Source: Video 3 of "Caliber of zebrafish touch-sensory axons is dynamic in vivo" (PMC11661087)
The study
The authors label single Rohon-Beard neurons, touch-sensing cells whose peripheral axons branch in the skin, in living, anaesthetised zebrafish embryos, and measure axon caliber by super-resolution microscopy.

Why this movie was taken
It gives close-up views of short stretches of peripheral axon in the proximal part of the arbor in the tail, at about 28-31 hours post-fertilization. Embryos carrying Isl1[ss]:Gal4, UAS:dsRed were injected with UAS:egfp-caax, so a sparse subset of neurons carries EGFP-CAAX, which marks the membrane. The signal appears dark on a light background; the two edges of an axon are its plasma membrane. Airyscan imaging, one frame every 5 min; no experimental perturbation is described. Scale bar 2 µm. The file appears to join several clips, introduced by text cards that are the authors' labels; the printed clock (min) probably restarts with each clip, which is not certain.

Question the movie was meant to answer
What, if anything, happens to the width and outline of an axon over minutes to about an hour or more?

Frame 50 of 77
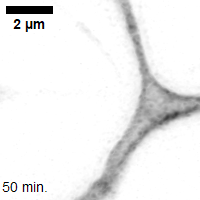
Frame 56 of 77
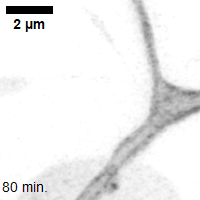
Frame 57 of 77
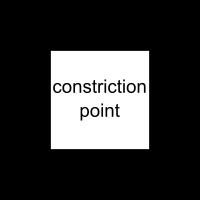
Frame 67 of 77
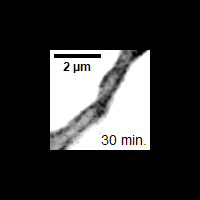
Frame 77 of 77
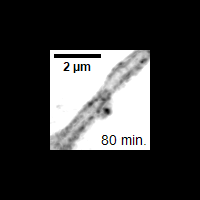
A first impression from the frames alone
A constriction keeps its address while both flanks empty and refill. Seen: a neck recurs at nearly the same place through 80 min. It is shallow at first, hidden by EGFP-CAAX-dense membrane at 15 and 35 min, and wider than parts of its flanks at 55 min, then returns at the old site and tightens to about 0.5-0.55 µm from 65 to 80 min. Known: cortical actomyosin can limit axon caliber in other neurons. Inference: a gap left between two passing swellings should drift or vanish when the flanks empty. Return to one spot suggests a fixed local restraint, such as an actomyosin ring, a spectrin or adhesion boundary, or a skin-cell edge. The authors label it a constriction point, so the neck is known; its survival through flank emptying is the notable part.

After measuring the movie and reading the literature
Recurring axon pinch beside a faint outside line
In one fish touch-sensing axon a pinch can be followed through all 17 frames (80 minutes), but it first slides about a micrometre toward the nearby branch point, and although the paper's own figure shows a faint thin line meeting the axon near it, what causes the pinch was not tested.

The tests that would identify a cause, a skin or second-neurite label in this recording and perturbation of the contact or of myosin, do not exist in these files. What follows describes one axon, and its cause is untested.

The authors already report the event: a constriction point that "appears and disappears, sometimes repeatedly", with this axon as the example. The question was whether it keeps one address.

The clip cannot show that by eye. Clips 3 and 4 are crops of one recording, and the clip 4 window moves relative to clip 3 by up to 1.6 um. In joined frames, measured from the upper branch point, a neck can be assigned in 17 of 17 frames. It shifts 1.36 um toward the branch by 45 min, then holds with SD 0.18 um over the last nine frames. In 6 of 17 frames I chose between two minima by continuity, and in 3 of those the rejected one was narrower. Over the wider shaft, another minimum was narrower than the neck in 7 of 17 frames. The tracking beats a shuffled null only at p=0.02. Faint background streaks could not tell whether neck or branch moved, and did not show the neck to be steadier than the branch.

The neck tightens late, from 0.65 to 0.54 um. Its flanks narrow and re-widen without tracking it, and at 55 min parts of both are thinner than the neck. They do not empty, so that part of the first reading is overstated.

Beside the neck, a fringe lies beyond it on one side in 17 of 17 frames and membrane-dense signal in 16 of 17. Fig 5D shows a thin line reaching the axon at or just beyond the neck in 4 of 4 panels, unmentioned in the passages read. I infer, without proof, contact with an outside structure. Against this, fringe and neck share slow drift but not frame-to-frame steps (r=0.07), and Video 4 gave no consistent narrowing where axons cross skin-cell borders (narrower in 6 of 10 frames; near resolution, no positive control).

A chance gap between swellings, a contractile ring (known to set diameter elsewhere) and a tilt in depth all remain open. Clip 2 has a neck beside its bend in 21 of 21 frames, again without an independent landmark.

Verdict: a real neck, already in the source paper; its fixed address holds only for the second half of the recording; contact with an outside structure leads at about 40%.

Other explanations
1) Gap between ordinary swellings, selected and centred by the authors, about 25%. For: narrower minima elsewhere in 7/17 frames, two candidates in 6/17, early drift, null beaten only at p=0.02. Against: assignable in 17/17 frames, steady late, neck width unrelated to flank width. 2) Intrinsic actomyosin or spectrin ring, about 20%. For: myosin II sets axon diameter in cultured neurons and narrows connectors between pearls. Against: no marker here, and nothing points to it specifically. 3) Mainly optical, the axon tilting or folding in depth, about 15%. For: dense membrane in 16/17 frames, kink. Against: clear narrowing at 75-80 min (0.49-0.55 um) between wide flanks. No z data to test it. Dimming alone is unlikely to explain the late tightening, as the threshold was scaled per frame.

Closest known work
Nearest: PMC11661087 (source, opened) and its published form PMC12114523 (opened at passages): same axon, same repeatedly appearing constriction. Left as new: the measured drift then steadiness, neck width unrelated to flank width, and the fringe and line beside it, all in one axon. PMC11706780 (opened at passages): mouse pearls that stay put in live imaging, connectors widened by blebbistatin; nanoscopic and regularly spaced. PMC7105375 (opened at passages): myosin II sets axon diameter in culture; no focal recurrent neck in passages read. PMC9406316 (opened at passages): mechanical environment and recurrent varicosity sites; swellings, not necks. PMC6450671 (opened at passages): epidermal sheaths end at cell junctions in fly; no caliber data in passages read. PMC5298879 and PMC6952388 not opened, seen in search only.

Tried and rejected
Fixed-threshold widths failed in dim late frames, replaced in a check. Tissue coordinates from faint streaks: too weak; node SD about 0.18 um per axis, neck 0.15 and 0.29 um, so the neck was not steadier than the node. Finding this axon in Video 2: no convincing match. Video 4 border versus away: mean width difference -1.0 to +0.8 px on about 10 px, narrower at borders in 6 of 10 frames, no positive control. Neck and flank widths: no correlation. Step correlation of neck and fringe: 0.07. The uniform null for the fringe offset ignores shared drift and is not relied on.

